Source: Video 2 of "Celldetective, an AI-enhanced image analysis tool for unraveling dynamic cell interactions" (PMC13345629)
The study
The authors present no-code software that segments, tracks and measures cells in time-lapse microscopy, and test it on immune assays. Here, human MCF-7 breast tumour cells (targets) are co-cultured with primary human natural killer (NK) cells in an antibody-dependent cytotoxicity assay using a bispecific anti-CD16 × HER2 antibody. The antibody dose in this clip is not stated.

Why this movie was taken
It demonstrates the viewer used to check and correct target-cell death events. It is a screen recording, so mouse actions and zooming are the user's. Right: a looping composite of Hoechst (blue, target nuclei), CFSE (green, NK cytoplasm) and propidium iodide (red, dead-cell nuclei), with markers on tracked targets. In the companion Video 1, the outer circle gives event class (red, event observed; blue, none) and the inner cross the current status (red, happened; blue, not yet); the same code probably applies here. Left: the selected cell's nuclear area (blue) and propidium iodide signal (red) against frame number; the dashed line appears to mark event time. Assay frames were typically 3 min apart; no scale bar.

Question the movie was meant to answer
How can a user inspect and edit each target cell's event class and timing?

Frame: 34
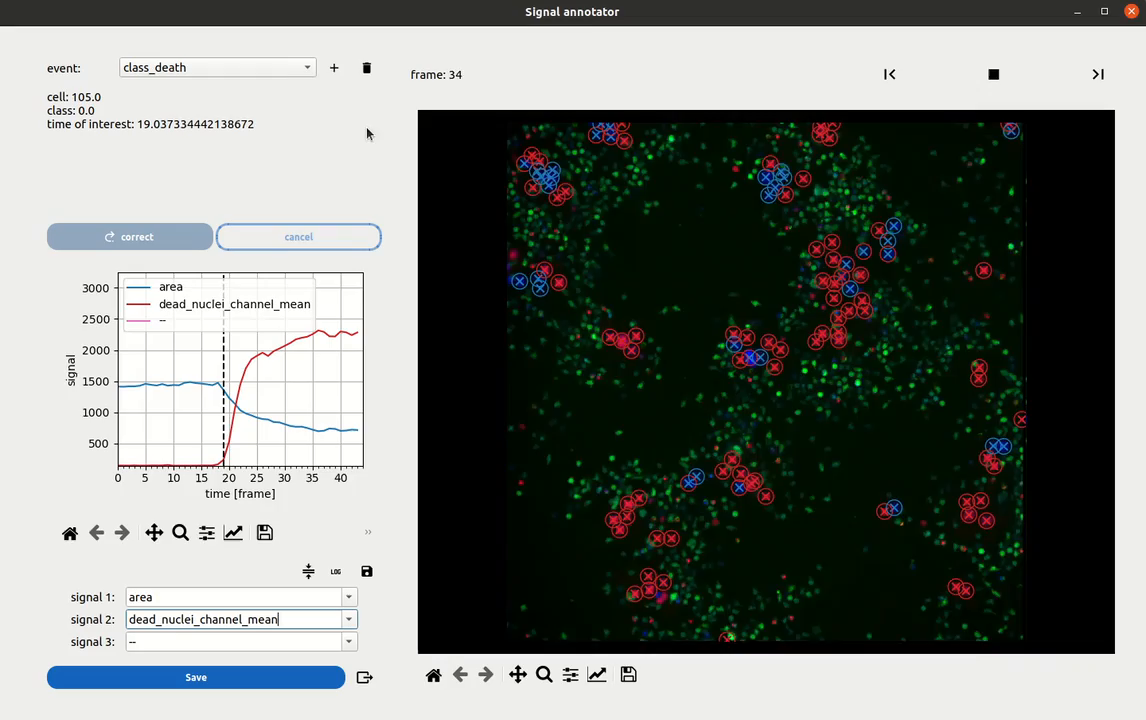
Primary human NK cells are being directed to kill MCF-7 breast tumour cells by a bispecific antibody that links CD16 on the NK cell to HER2 on the target. In such assays, CD16 engagement normally triggers the NK cell to release perforin and granzymes onto the target. Once the target's membrane fails, propidium iodide enters and binds nuclear DNA, while Hoechst reports its nucleus and CFSE the NK cytoplasm. The movie probes which targets die, and when.

This loop opens late, at frame 34 (about 100 min at the typical interval). If the companion video's code applies, most tracked targets have already died, but survivors remain within the same clusters, so killing varies between neighbours. CFSE-labelled NK cells are dense around many clusters, although this view cannot show which one killed which target.

Cell 105 gives one death history. Its nucleus stays stable until about frame 19, then shrinks to roughly half its area as propidium iodide signal climbs more than tenfold, most steeply over about five frames. Halving the area could only about double the dye's concentration, so the rise mainly reports new entry. The near-simultaneous onset of shrinkage and dye entry suggests early membrane permeabilisation, probably by perforin, rather than prolonged apoptosis with late leakage.

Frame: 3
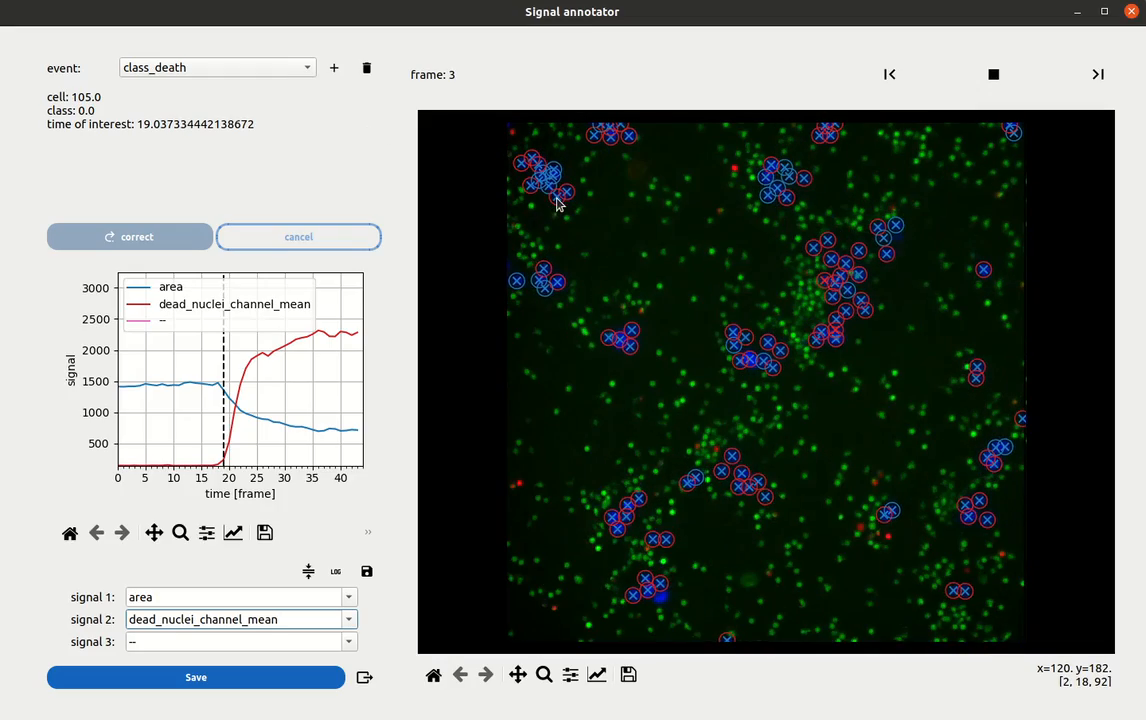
The assay has looped back to its start (frame 3, about 9 min at the typical interval), before most killing. Nearly all tracked MCF-7 cells now carry a "not yet" cross inside a circle that often predicts later death, which supports the marker code assumed earlier. The last frames before the restart still added about ten deaths to roughly 76 among some 107 targets, so killing was slowing rather than finished; most of it falls between these two phases.

The NK cells are the population that relocates. At the start many CFSE-labelled cells are spread across the field, whereas late in the assay they crowd around many target clusters and leave large areas empty. Targets keep nearly the same positions, as adherent cells should. One dense NK group already lies along a flank of the largest cluster at frame 0 and stays about as dense through frame 3, so some targets begin the assay with far more potential killers nearby. Meanwhile about a quarter more CFSE-labelled cells become visible across the field, probably as they settle. NK migration and antibody-stabilised contacts probably drive the later crowding, though chemokines or fluid drift could contribute. The few early propidium iodide-positive spots away from tracked targets are probably cells already dead at the start.

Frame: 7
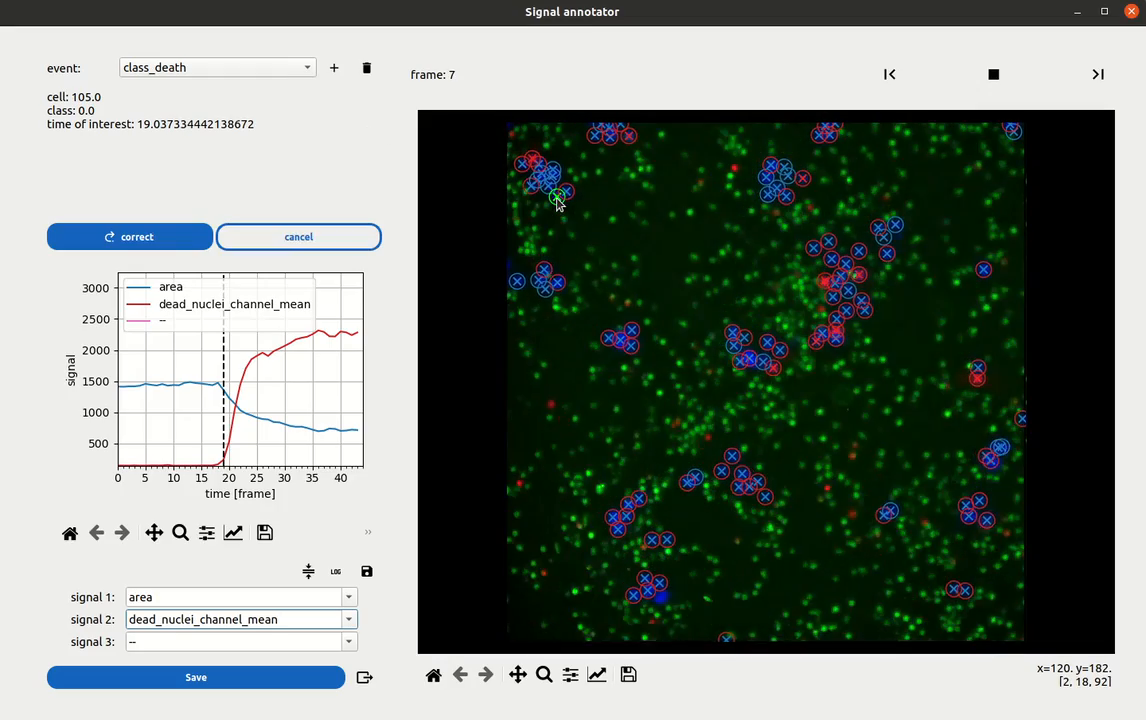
The first clear wave of killing has begun, about 9-21 min in at the typical interval. In the largest MCF-7 cluster, two cells marked as dying by frame 3 brighten with propidium iodide by frame 6, and more are marked dead by frame 7, both along the flank beside the dense NK group. Isolated deaths appear in other clusters, including one of a pair that goes from undetected dye to bright within about three frames. That speed matches cell 105's trace and fits rapid membrane failure, probably from perforin. Cell 105 itself is still marked alive.

Few CFSE-labelled NK cells surround that pair, so crowding is not required; one or a few effective contacts may suffice. Neighbours diverge, perhaps because of chance contact, HER2 level or NK potency.

The NK cells are spreading out rather than gathering. The dense group beside the largest cluster has lost about a third of its cells by frame 7, although more CFSE-labelled cells are visible in the field as a whole. Untracked propidium iodide-positive spots also change position, so passive drift may contribute alongside NK migration.

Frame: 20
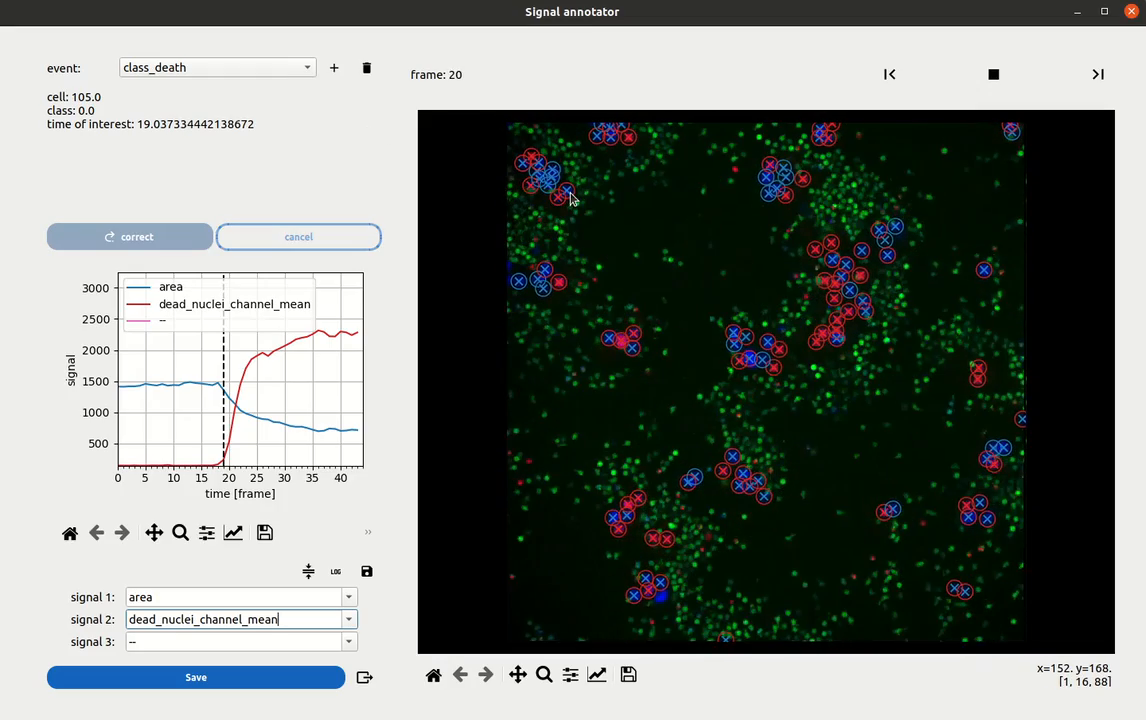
Killing spreads through most MCF-7 clusters while the NK cells reorganise around them, about 21-60 min in at the typical interval. Targets scored dead rise from about 10 to about 43 of some 107. Two neighbouring isolated targets are both marked dead by about frame 10, deaths accumulate in the largest cluster, and cell 105's marker turns to dead by frame 20, matching its trace. Living cells still sit between dead ones, so death is not advancing as a simple front.

The NK cells are most evenly spread at frames 9-10 and then condense from about frame 12 into crowds around clusters, leaving large areas empty by frame 20. The number in view also climbs until about frame 12, probably as late arrivals settle, but barely changes afterwards, so the crowds form by redistribution. About a fifth of all deaths precede this. NK cells probably migrate, stick to targets and bind one another; signals from engaged NK cells could recruit more, although fluid flow remains possible.

Crowding still predicts death poorly: the densest group, which nearly triples between frames 9 and 20, lies between clusters, and several targets beside it stay alive. Productive contact, HER2 level or NK potency may matter more than local numbers.

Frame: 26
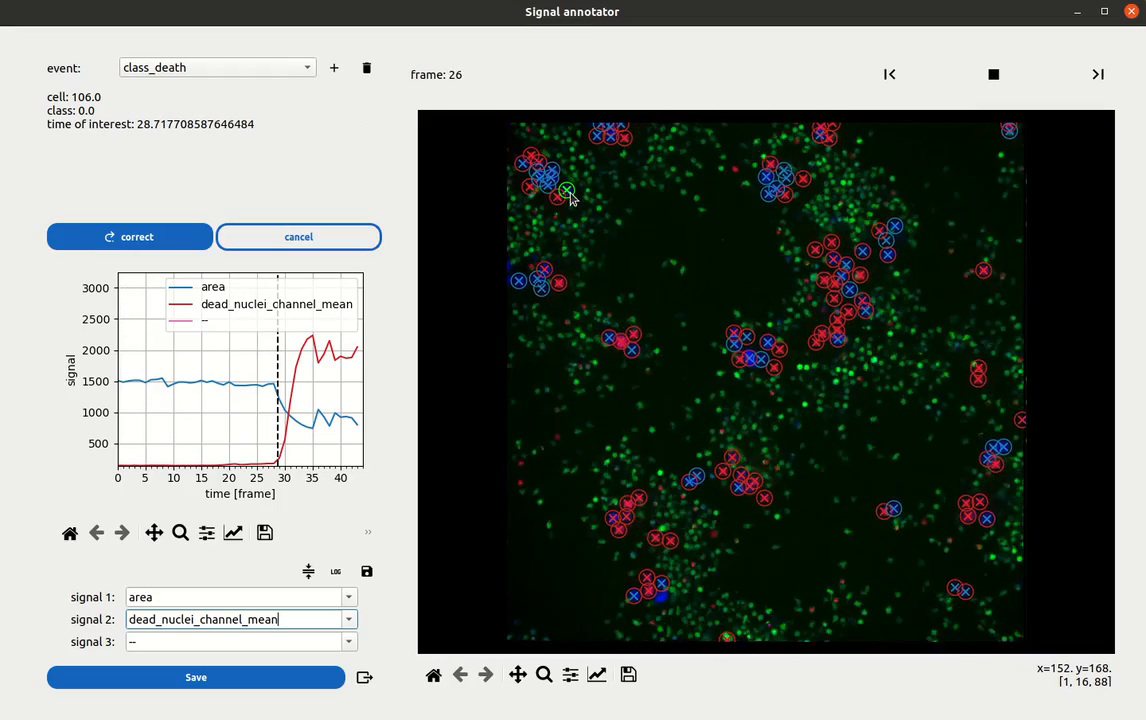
Killing continues about 60-78 min in at the typical interval, with MCF-7 cells that had so far escaped now dying; about 18 more are scored dead. In the lower-central cluster, nearly all living cells are marked dead by frame 26, most of them by frame 24. Isolated targets near the far edge also switch to dead. The largest cluster changes much less, so the burst is local. CFSE-labelled NK cells keep their overall distribution, and the densest group holds nearly the same number of cells, so these deaths need no further large-scale gathering.

Cell 106 is still alive, but its full trace shows the same program as cell 105 about ten frames later: nuclear area halves and propidium iodide climbs over roughly six frames from frame 29. These two cells suggest that a target's survival time is set mainly by the wait for an effective NK hit, while membrane failure is then rapid. Its later opposite swings in area and mean dye probably reflect changing nuclear outlines, not recovery.

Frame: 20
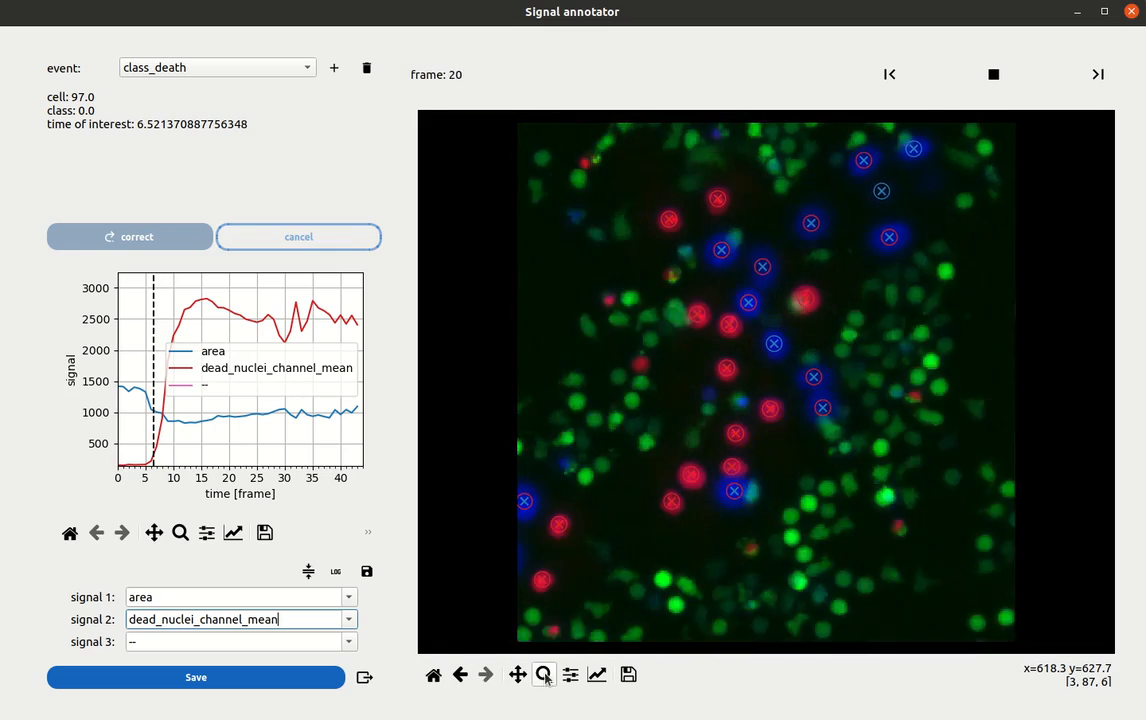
The largest MCF-7 cluster is being killed from one flank. At frame 6 a dense CFSE-labelled NK group lies along that side, and by frame 20 most targets there have propidium iodide-filled nuclei, while most on the opposite flank remain alive. I should soften my earlier claim that crowding predicts death poorly: early local NK density may matter here, even though that crowd has since thinned and NK cells now also lie beside survivors.

One exception on the surviving flank points to contact. An NK cell already overlies a living target at frame 1, and a second lies close by from frame 3. Propidium iodide enters the target at frame 7 and fills it by frame 8, after at least 18 min of contact, so this looks like a direct hit, although granule release is not visible. The first NK cell stays on the dead target through frame 20, while the second moves off toward a neighbour that survives this interval. In other antibody-directed killing, CD16 shedding helps NK cells detach (PMC6122987), so the attached killer may have kept its CD16 engaged or may itself be damaged.

Cell 97 repeats the death program much earlier, near frame 6.5. Its nucleus starts shrinking one or two frames before the steep dye rise, so nuclear collapse may begin slightly before full membrane failure.

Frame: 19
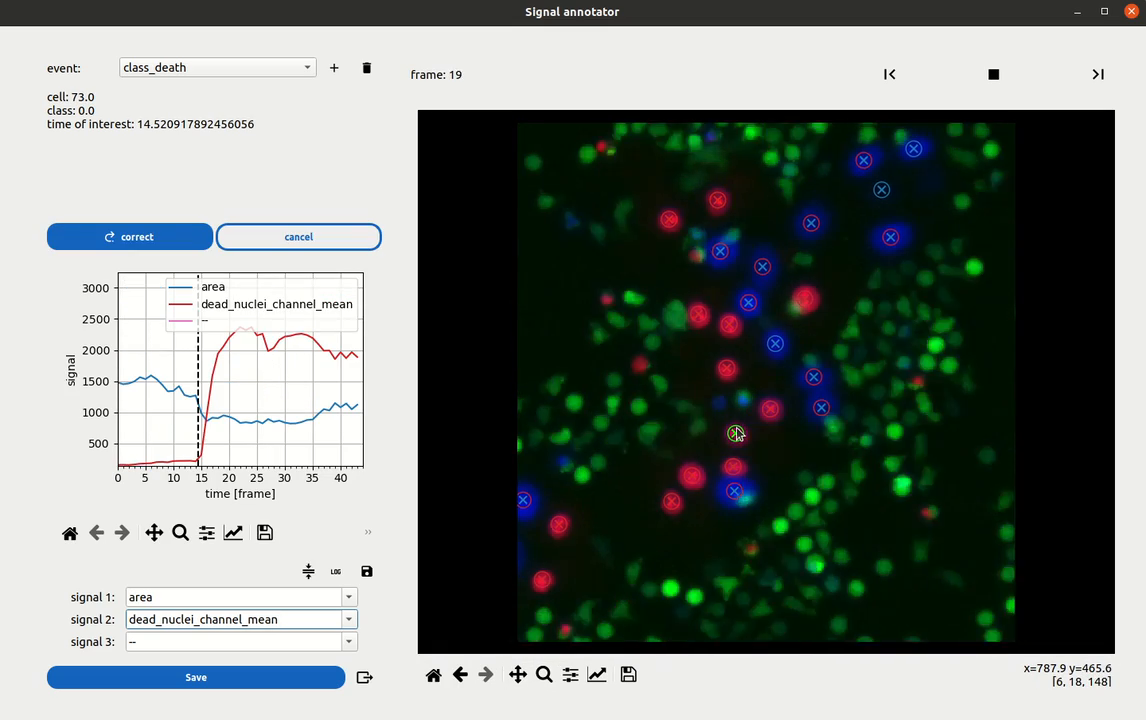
Attachment by an NK cell does not kill at once. A CFSE-labelled NK cell attaches to cell 84 by frame 14 and stays against it until the target's membrane fails near frame 27.5, about 40 min later at the typical interval. Another NK cell had lain on cell 84 at frame 3 and gone by frame 4 without killing it then. I should refine my earlier idea: the wait probably includes time after contact, for synapse maturation, repeated perforin hits or a more effective killer. In other antibody-directed NK assays, lysis takes from 12 min to almost 3 h after contact (PMC8008054).

Cell 84's nucleus begins shrinking about two frames before propidium iodide climbs, and at frame 29 it is marked dead while still mostly Hoechst-stained. This strengthens cell 97's hint that nuclear collapse starts slightly first. Cell 73 collapses near frame 14.5 after a slow area decline, though defocus around frame 6 may inflate its starting size.

The largest cluster's surviving flank was mostly delayed, not spared. Several of its cells die between frames 20 and 40, yet one target amid dead neighbours remains alive at frame 40, so some cells resist or escape an effective hit.

Many NK cells also show a Hoechst signal late, more clearly after frame 35. They may take up dye from medium or dead targets, although a field-wide brightness change could add to it.

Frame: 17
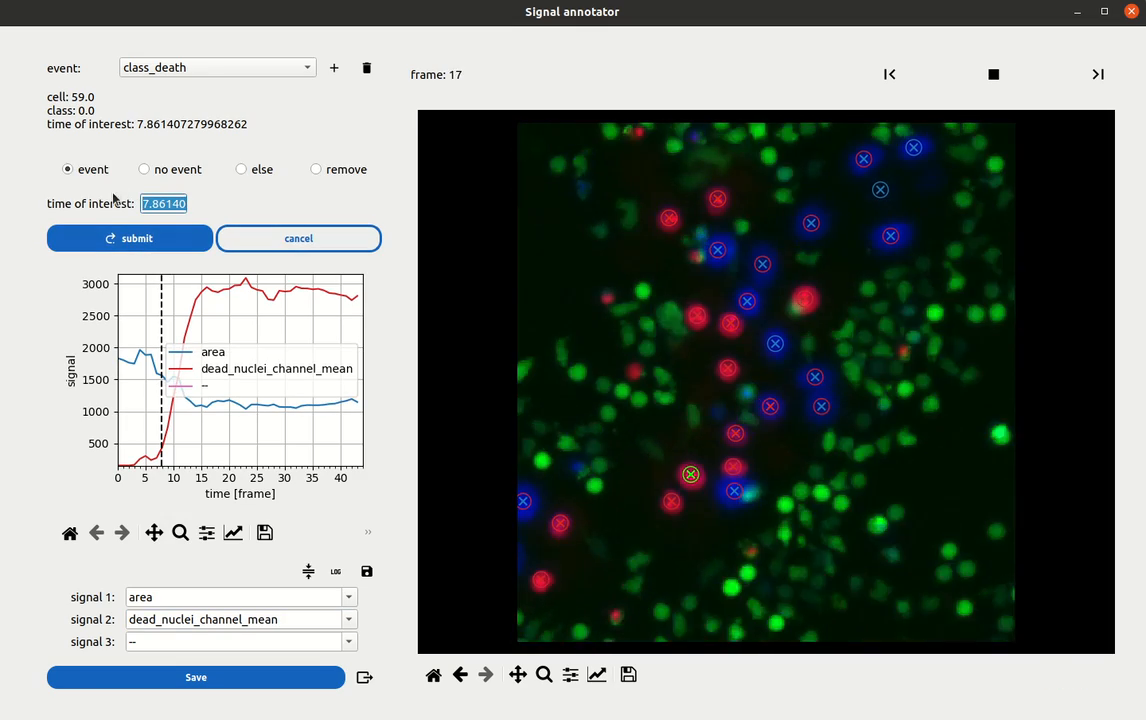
Killing in the largest MCF-7 cluster follows where the NK cells are, with a lag. CFSE-labelled NK cells crowd the flank beside cell 59 at the start of the loop, and that cell and two close neighbours are dead or filling with propidium iodide by frame 10, although cell 84 beside them is not. The opposite flank has few NK cells at first, gains them steadily from about frame 6 to 14, and its two outer targets are marked dead around frames 24-26 and are dye-filled by about 30. Part of these targets' delay was therefore probably waiting for NK cells to arrive, but roughly 30 min more pass before they die, so contact, synapse formation or resistance must account for the rest.

Cell 59's nuclear area begins falling around frame 6, just before propidium iodide climbs steeply from frame 8 to about 15, another case of nuclear collapse slightly leading full membrane failure. An NK cell lies at its edge at frames 1-2, a possible source of the hit. Its small dye bump near frame 5 coincides with softening focus and a neighbour turning very bright, so overlapping light is likelier than a brief, repaired perforin leak. Inside the cluster, another target turns from Hoechst-stained to propidium iodide-filled between frames 16 and 19, confirming that failure is quick once it starts.

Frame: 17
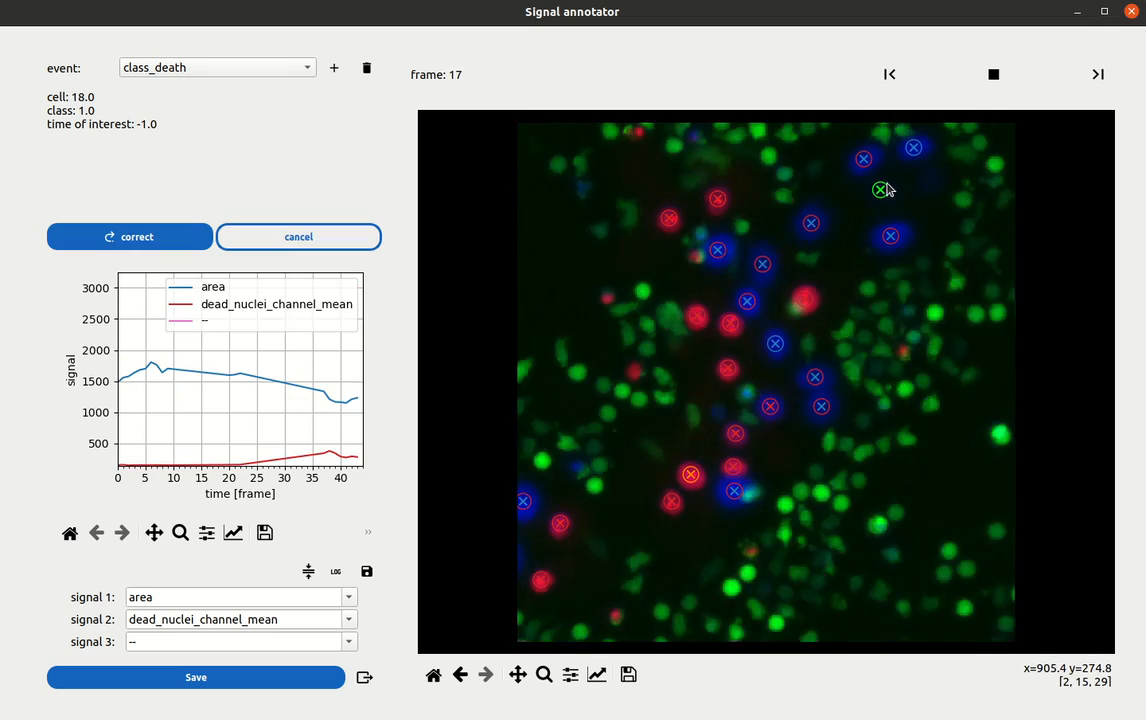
Cell 18 is scored as a survivor, but its record does not show a clear healthy target. Its mean propidium iodide signal stays near baseline to about frame 22 and peaks below 400 near frame 38, against about 3000 in cell 59, so it never shows the usual abrupt membrane failure. Yet its marker lies over very little Hoechst signal from the start of the loop, beside another dim, untracked nucleus, and long straight stretches in its trace suggest interpolation across missed detections. The fall in area and slight dye rise could mean a weak late leak, but a poorly stained nucleus that was often missed, or a tracking swap, is at least as likely. Some blue-circled "survivors" in my earlier notes may therefore be poorly followed cells.

Well-stained neighbours do die: one beside cell 18 is marked dead from about frame 24, and another in the largest cluster between frames 32 and 37. Cell 59's biology is unchanged; its scored death moves from 7.86 to 7.0, closer to the start of nuclear shrinkage and before the steep dye rise.

